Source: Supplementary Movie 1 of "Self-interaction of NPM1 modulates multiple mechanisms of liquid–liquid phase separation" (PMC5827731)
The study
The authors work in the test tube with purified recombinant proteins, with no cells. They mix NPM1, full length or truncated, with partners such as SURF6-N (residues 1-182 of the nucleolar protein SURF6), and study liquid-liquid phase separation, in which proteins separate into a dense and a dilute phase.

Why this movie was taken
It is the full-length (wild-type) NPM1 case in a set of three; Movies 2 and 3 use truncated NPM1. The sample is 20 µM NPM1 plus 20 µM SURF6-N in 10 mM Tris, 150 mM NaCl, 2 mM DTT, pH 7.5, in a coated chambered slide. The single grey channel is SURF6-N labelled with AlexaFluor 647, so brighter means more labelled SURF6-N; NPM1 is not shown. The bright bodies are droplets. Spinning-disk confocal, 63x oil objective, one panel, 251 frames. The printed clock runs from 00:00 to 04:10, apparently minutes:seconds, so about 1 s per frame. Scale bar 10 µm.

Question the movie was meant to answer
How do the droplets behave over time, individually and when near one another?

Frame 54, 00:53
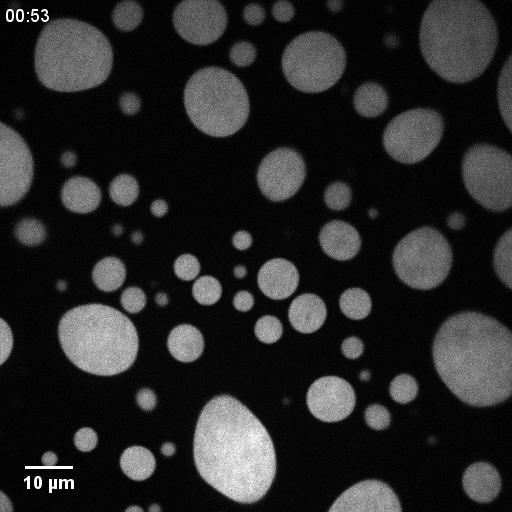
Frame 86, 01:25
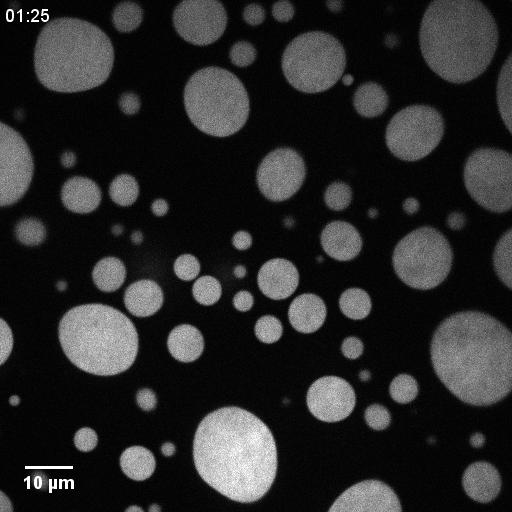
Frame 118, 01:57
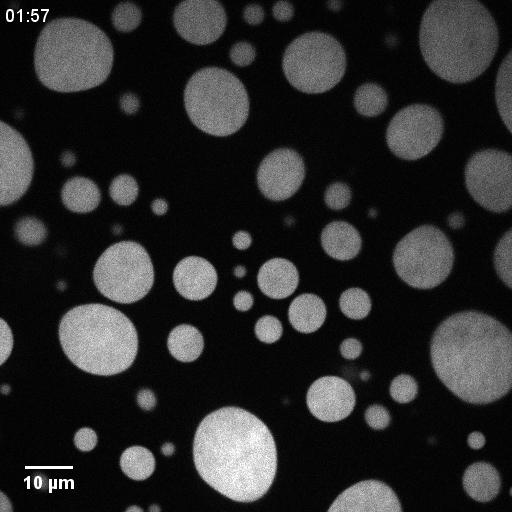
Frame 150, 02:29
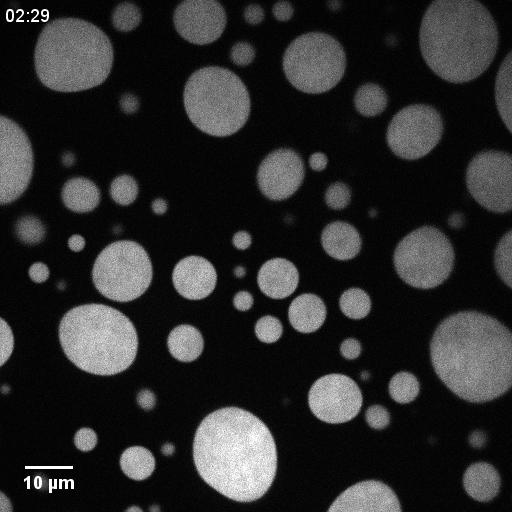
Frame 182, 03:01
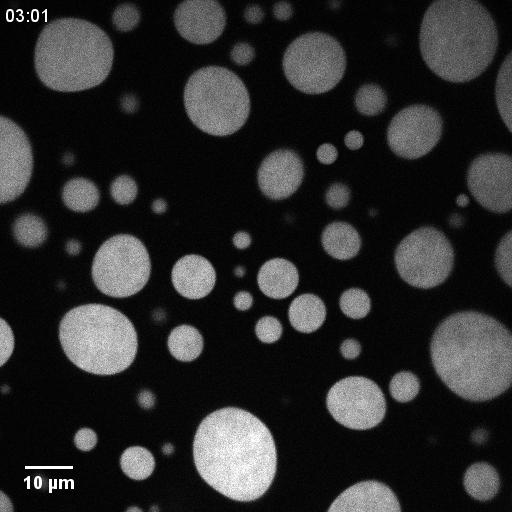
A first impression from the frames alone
Relaxation speed depends on whether the partner was free or slide-bound, more than on size. Frames: the upper-right droplet rounds within about 5 s of absorbing a settling newcomer (00:09-00:14). At nearly the same size it stays egg-shaped for tens of seconds after absorbing a resting neighbour at 00:46. The lower-centre egg shortens fast until about 00:58, then keeps its asymmetry to 04:10. Established: a free viscous droplet relaxes on a time set by viscosity x size / surface tension, so similar sizes should relax alike. Inference: contact-line pinning at the coated slide arrests the shape, so fusion times from resting pairs would overestimate the viscosity-to-surface-tension ratio and could be misread as hardening.

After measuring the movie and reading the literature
Droplets with resting neighbours sometimes round up slowly
One protein droplet rounded up within seconds after merging with a fresh arrival but stayed egg-shaped for minutes after absorbing a resting neighbour; only two of four mergers with resting neighbours were clearly slow, so sticking to the slide is a likely but untested cause.

First, what cannot be tested here: the contact footprint, suspended fusions, and FRAP in the slow droplets. Pinning is therefore an inference, and a size-matched resting pair in truncated protein does not exist in these movies.

The reader's central comparison is real. One full-length NPM1:SURF6-N droplet rounded from aspect ratio 1.32 to 1.08 in two frames after a newcomer, but took about 18 frames from 1.33 to 1.20 after a resting partner, and was still 1.15 near the end. Sizes were similar (5.5 and 5.9 um) and fixed thresholds agree. Fluorescence stops entering the field around the slow pair by frame 49, so continuing hidden inflow is unlikely. This is one droplet and two fusions.

Across 11 scored WT fusions, two of four resting cases and none of six newcomers stayed clearly elongated at 10 s. Resting partners are slower as a group (p=0.019), about twofold after size adjustment (p=0.033). But this falls to 1.4-fold without frame 47, and to p=0.057 with two-body events only. Hosts repeat, and size predicts time as well (rho 0.72). "More than on size" is not shown. The lower-centre egg is a weak example, since its host was already out of round.

Edge movement gives mixed support for pinning. At frame 47 the partner-side edge holds and the rear creeps; with newcomers at frames 10 and 96 the partner side retracts and the rear stays. Yet holding the partner-side edge was followed by slow rounding in only one of four cases, and two slow cases had a retracting edge and were large. Still WT droplets are out of round more often than truncated ones, 19 of 32 against 1 of 29, which fits stronger holding by the slide but has other explanations. Six of six N188 fusions rounded within two frames, one of them a long-resting pair, all smaller.

The paper describes fusion without relaxation analysis. Its Fig. 3a strip is the fast newcomer fusion, frames 10-14, labelled at twice the speed of the movie clock. Supplementary Fig. 6d shows bleached WT droplets recovering.

Adhesion of condensates to glass is a recognised concern (PMC11145189), though there one system fused equally fast on two coatings. I place this as a new case of known wetting behaviour. Footprint z-stacks, suspended fusions and more resting pairs matched for size would decide.

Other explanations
1. SIZE. For: rho 0.72; exponent 1.2; slow frames 49 and 192 are the largest (R 8.3-9.6 um). Against as sole cause: R 5.5-6.4 um spans 1.3-9.2 s. 15 % as sole cause of frame 47; near certain as contributor.
2. HIDDEN OUT-OF-PLANE VOLUME. For: the frame-47 partner is dim (54 vs 98) and blurred. Against: summed fluorescence stops rising by frame 49 and area is flat 48-60, while AR is still 1.32 at frame 50. The full 3D shape is unseen. 10 %.
3. HARDENING. Against: later fast fusions; WT droplets recover in FRAP (Fig. 3d; Supplementary Fig. 6d at 50 s). Not measured in the slow egg. 5 %.
4. SMALL PARTNER AND DIFFERENT STARTING SHAPE. For: frames 47 and 192 have small partners. Against: matching AR keeps the contrast; the small partner at frame 164 is faster. 10 %.
5. SEGMENTATION. Fixed thresholds agree. Below 2 %.
6. FOCUS DRIFT. Small droplets dim and the upper-right area falls about 14 % late in the movie; this affects late AR, not the first 20 s.

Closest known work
Nearest opened: PMC11145189, on condensate adhesion to glass and Pluronic F127 passivation; it fits aspect-ratio relaxation and warns that surface contact can alter material properties. In its one fusion comparison (polySUMO/polySIM, high contact angle) speed was the same on two coatings, which counts against a general adhesion effect. Left as new: within one field, the same droplet rounding fast and then slowly, and WT droplets out of round more often than truncated ones.
PMC8514506 (opened): trapped-droplet measurements; fusion governed by viscoelastic relaxation, not pinning.
PMC10586374 and PMC8016194 (openings only): droplets with low tension wet common slides; contact-line pinning opposes droplet motion.
Slow relaxation of merging sessile drops is known wetting physics from my own knowledge; not found in search, so a lead only.

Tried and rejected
Resting-versus-free as a strict rule: 2 of 4 resting fusions (164, 209) were not slow by the 10 s criterion. Held partner-side edge as predictor: 1 of 4 held were slow. Egg as a clean example: its asymmetry predates fusion and its partner is mixed. "Only WT is non-round": narrowed, one N188 droplet at R 2-3 um has AR 1.235, and 90th-percentile AR at that size was no lower in N188. WT being less mobile: 20 s median shifts do not differ clearly. Frame 96 was mis-seeded in a check and redone; frame 162 left out for a wrong partner. A threshold run in a check crashed; two others run in a check.

